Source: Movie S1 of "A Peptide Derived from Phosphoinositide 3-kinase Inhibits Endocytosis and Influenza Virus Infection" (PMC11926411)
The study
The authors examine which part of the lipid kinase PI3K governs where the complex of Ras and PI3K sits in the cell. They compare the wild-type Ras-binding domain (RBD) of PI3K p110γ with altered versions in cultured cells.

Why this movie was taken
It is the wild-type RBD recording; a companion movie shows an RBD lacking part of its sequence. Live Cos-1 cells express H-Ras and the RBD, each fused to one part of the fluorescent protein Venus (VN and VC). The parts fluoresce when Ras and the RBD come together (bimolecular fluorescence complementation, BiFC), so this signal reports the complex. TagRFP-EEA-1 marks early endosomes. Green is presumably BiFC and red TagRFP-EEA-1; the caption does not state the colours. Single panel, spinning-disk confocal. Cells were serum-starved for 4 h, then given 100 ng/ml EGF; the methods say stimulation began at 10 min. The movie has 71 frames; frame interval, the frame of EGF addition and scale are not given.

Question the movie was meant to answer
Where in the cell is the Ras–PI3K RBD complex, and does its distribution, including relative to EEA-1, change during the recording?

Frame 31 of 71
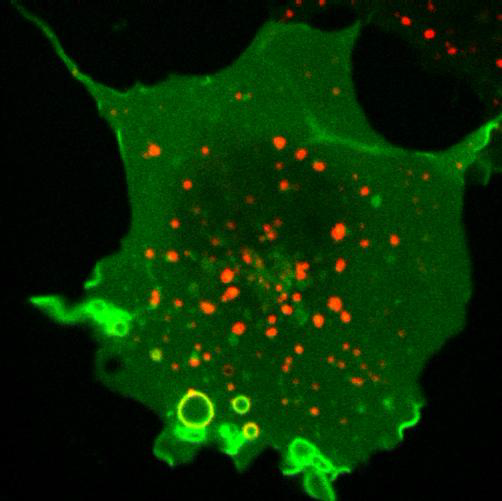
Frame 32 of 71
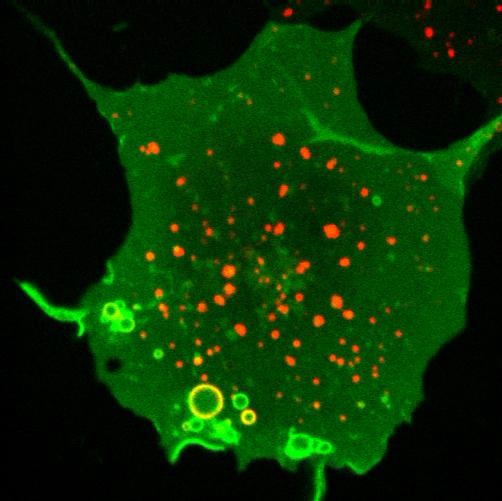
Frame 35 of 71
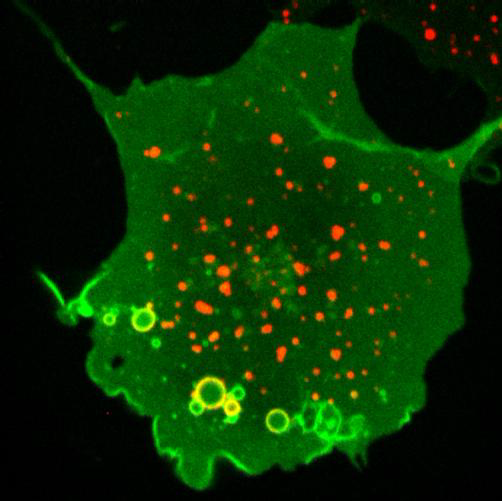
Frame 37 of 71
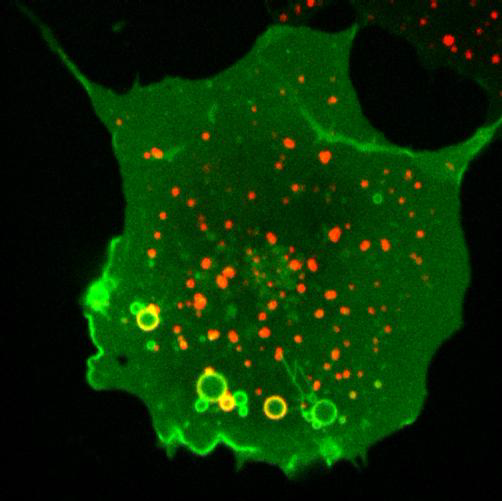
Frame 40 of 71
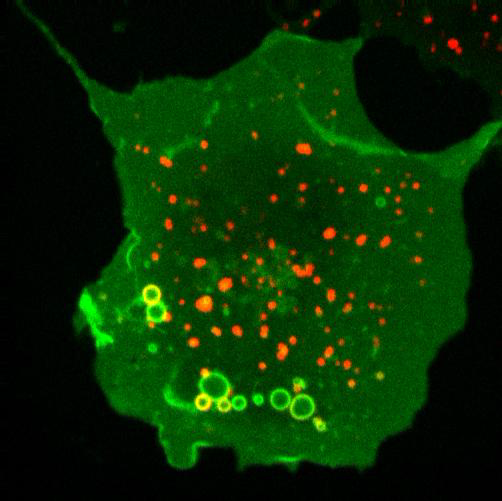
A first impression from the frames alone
EEA-1 returns several times as a brief, whole-rim coat on one macropinosome. Seen: the rim is EEA-1-positive at frames 31-35, loses most of it by 37-39, is thinly coated again at 41, bare at 43-45, coated at 51, bare at 53, coated at 55 and bare at 57. Ras-RBD complex stays on the rim throughout. The notes add brief coats at 44 and 48 and a weak one near 60. Known: early-to-late maturation is usually described as one loss of EEA-1. Inference: the membrane may sit near a threshold where Rab5 or PI3P can switch on again, making it excitable rather than moving one way. Neighbours do not brighten with it, which argues against a global focus or exposure change.

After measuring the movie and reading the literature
EEA-1 can return to a macropinosome
In one cell, the early-endosome marker EEA-1 left large drinking vesicles and later returned evenly around some of them, but the quick repeated blinking reported for the largest one follows small focus shifts and cannot yet be called real cycling.

The claim was that EEA-1 returns several times, as a brief whole-rim coat, to the largest macropinosome, and that its membrane may be excitable. The test that matters most is focus, and it came out partly against the claim. The tests of mechanism (3D, Rab5, PI3P, Rab7) cannot be run on this movie.

The brief coats are there in the pixels. On the largest ring EEA-1 peaks at frame 33, is gone by 38, and complete faint rings reappear at 41, 44, 48, 51, 55 and perhaps 60. Two of these barely exceed the most that bright ruffle membrane shows in red. The neighbouring rings reveal a small focus shift shared across the group, and all five clear coats fall in frames shifted the same way. Three other frames shifted as much are bare, and the coats are rings with an empty centre, so focus does not explain everything. Still, the apparent rhythm of three to four frames cannot be trusted, and the first reader's argument that neighbours rule out a focus change does not hold.

A narrower result survives. On a second large ring EEA-1 is lost at 41-42, returns strongly at 43-46 and is lost by 47, while its radius stays within 10.4-10.7 pixels and the Ras complex stays on. A small ring is bare at 42 and 44-45 and strongly coated from 46. These coats hold in frames shifted either way. So a robust return was seen on 2 of 6 tracked rings in one cell; 4 of 6 show some return; 2 of 6 show only one loss, and the largest ring stays bare after 60.

What brings EEA-1 back is untested. Red vesicles dock on both rings around the moment of return, so fusion or brief contact is about as likely as switching of Rab5 or PI3P on the membrane. On the largest ring, contact is present whether it is coated or bare. Timing independence between rings is not established: three of six pairs correlate, with mixed sign.

The source paper plots only total colocalised area (Figs. 1D, 2H, 4D) and mentions no return. The nearest opened paper reports Rab5 leaving and re-binding endosomes every 2-4 min when Rab7a is blocked. What is left as new is small: return of a whole EEA-1 coat on two EGF macropinosomes without that block. The companion movie has no rings in which to test it.

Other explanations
1. Focus movement exposing an uneven coat: about 45% for the V1 pulses, under 10% for V3 43-46 and V4 46-54. For: a check shared shift, 5 of 5 V1 pulses on one side; V2 red rises with focus (rho 0.58, p=0.011), V3 red with own radius (0.51, p=0.029), V4 with global sharpness (0.49, p=0.041); V4's single-frame blip at 43 lies between shifted frames. Against: see best explanation.

2. Fusion or kiss-and-run with EEA-1 vesicles, as trigger or source: about 40% for V3 and V4. For: a red double blob touches V3 at 41-43 and is gone by 44 as the coat appears; red vesicles are near or touching V4 at 46-49; contact-driven EEA1 gain is published (PMC10397212). V1 shell contact is slightly higher in rise frames (mean about 25% vs 20%). Against: contact is present in every V1 frame, coated or bare; V3 radius does not grow; V3's weak return at 50 had 0% contact.

3. Rab5/PI3P switching from the cytosol, vesicle-autonomous: about 40% for V3/V4. For: even whole-rim gain and one-frame loss. Against: no probe. Independence is not proven: red changes correlate at p<0.05 in 3 of 6 pairs, with mixed sign.

4. Bleed-through or exposure: under 3% for strong returns; V1 at 44 and 48 is only just above the null maximum.

5. Ring identity swap: about 2% V3, 5% V4.

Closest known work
PMC8106955 (opened) is nearest. Same: an early-endosome coat (Rab5) detaches and re-attaches on single endosomes, 2-4 min period in HeLa; EEA1 and Rab5 detach together in maturation. Differs: Rab5, only with Rab7a blocked or depleted, not EGF macropinosomes.
PMC10397212 (opened): APPL1/EEA1 back-and-forth and pulsatile EEA1 on some small endosomes in nocodazole; contact triggers EEA1 gain.
PMC3260314 (opened): two PI3P waves on worm phagosomes.
PMC8590015 (opened): biphasic Phafin2 on macropinosomes.
PMC2726762 (opened): transient Rab21/Rab5 on macropinosomes; no return in the passages read.
Left as new: whole-rim EEA-1 return on 2 EGF macropinosomes without a Rab7 block, Ras-RBD signal retained.

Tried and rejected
My first draft rejected focus as the cause for V1 and claimed independent timing. The shared-focus test and pairwise correlations do not support that, so both are withdrawn. The 3-4 frame rhythm on V1 is also withdrawn as evidence of a clock. Comparison of loss speed with Fig. 6B is dropped as evidence because that curve is an average including drug entry. Bleed-through is rejected for strong returns only. The automatic ring detector failed on both movies and was not used. Ten literature searches, open-access only.

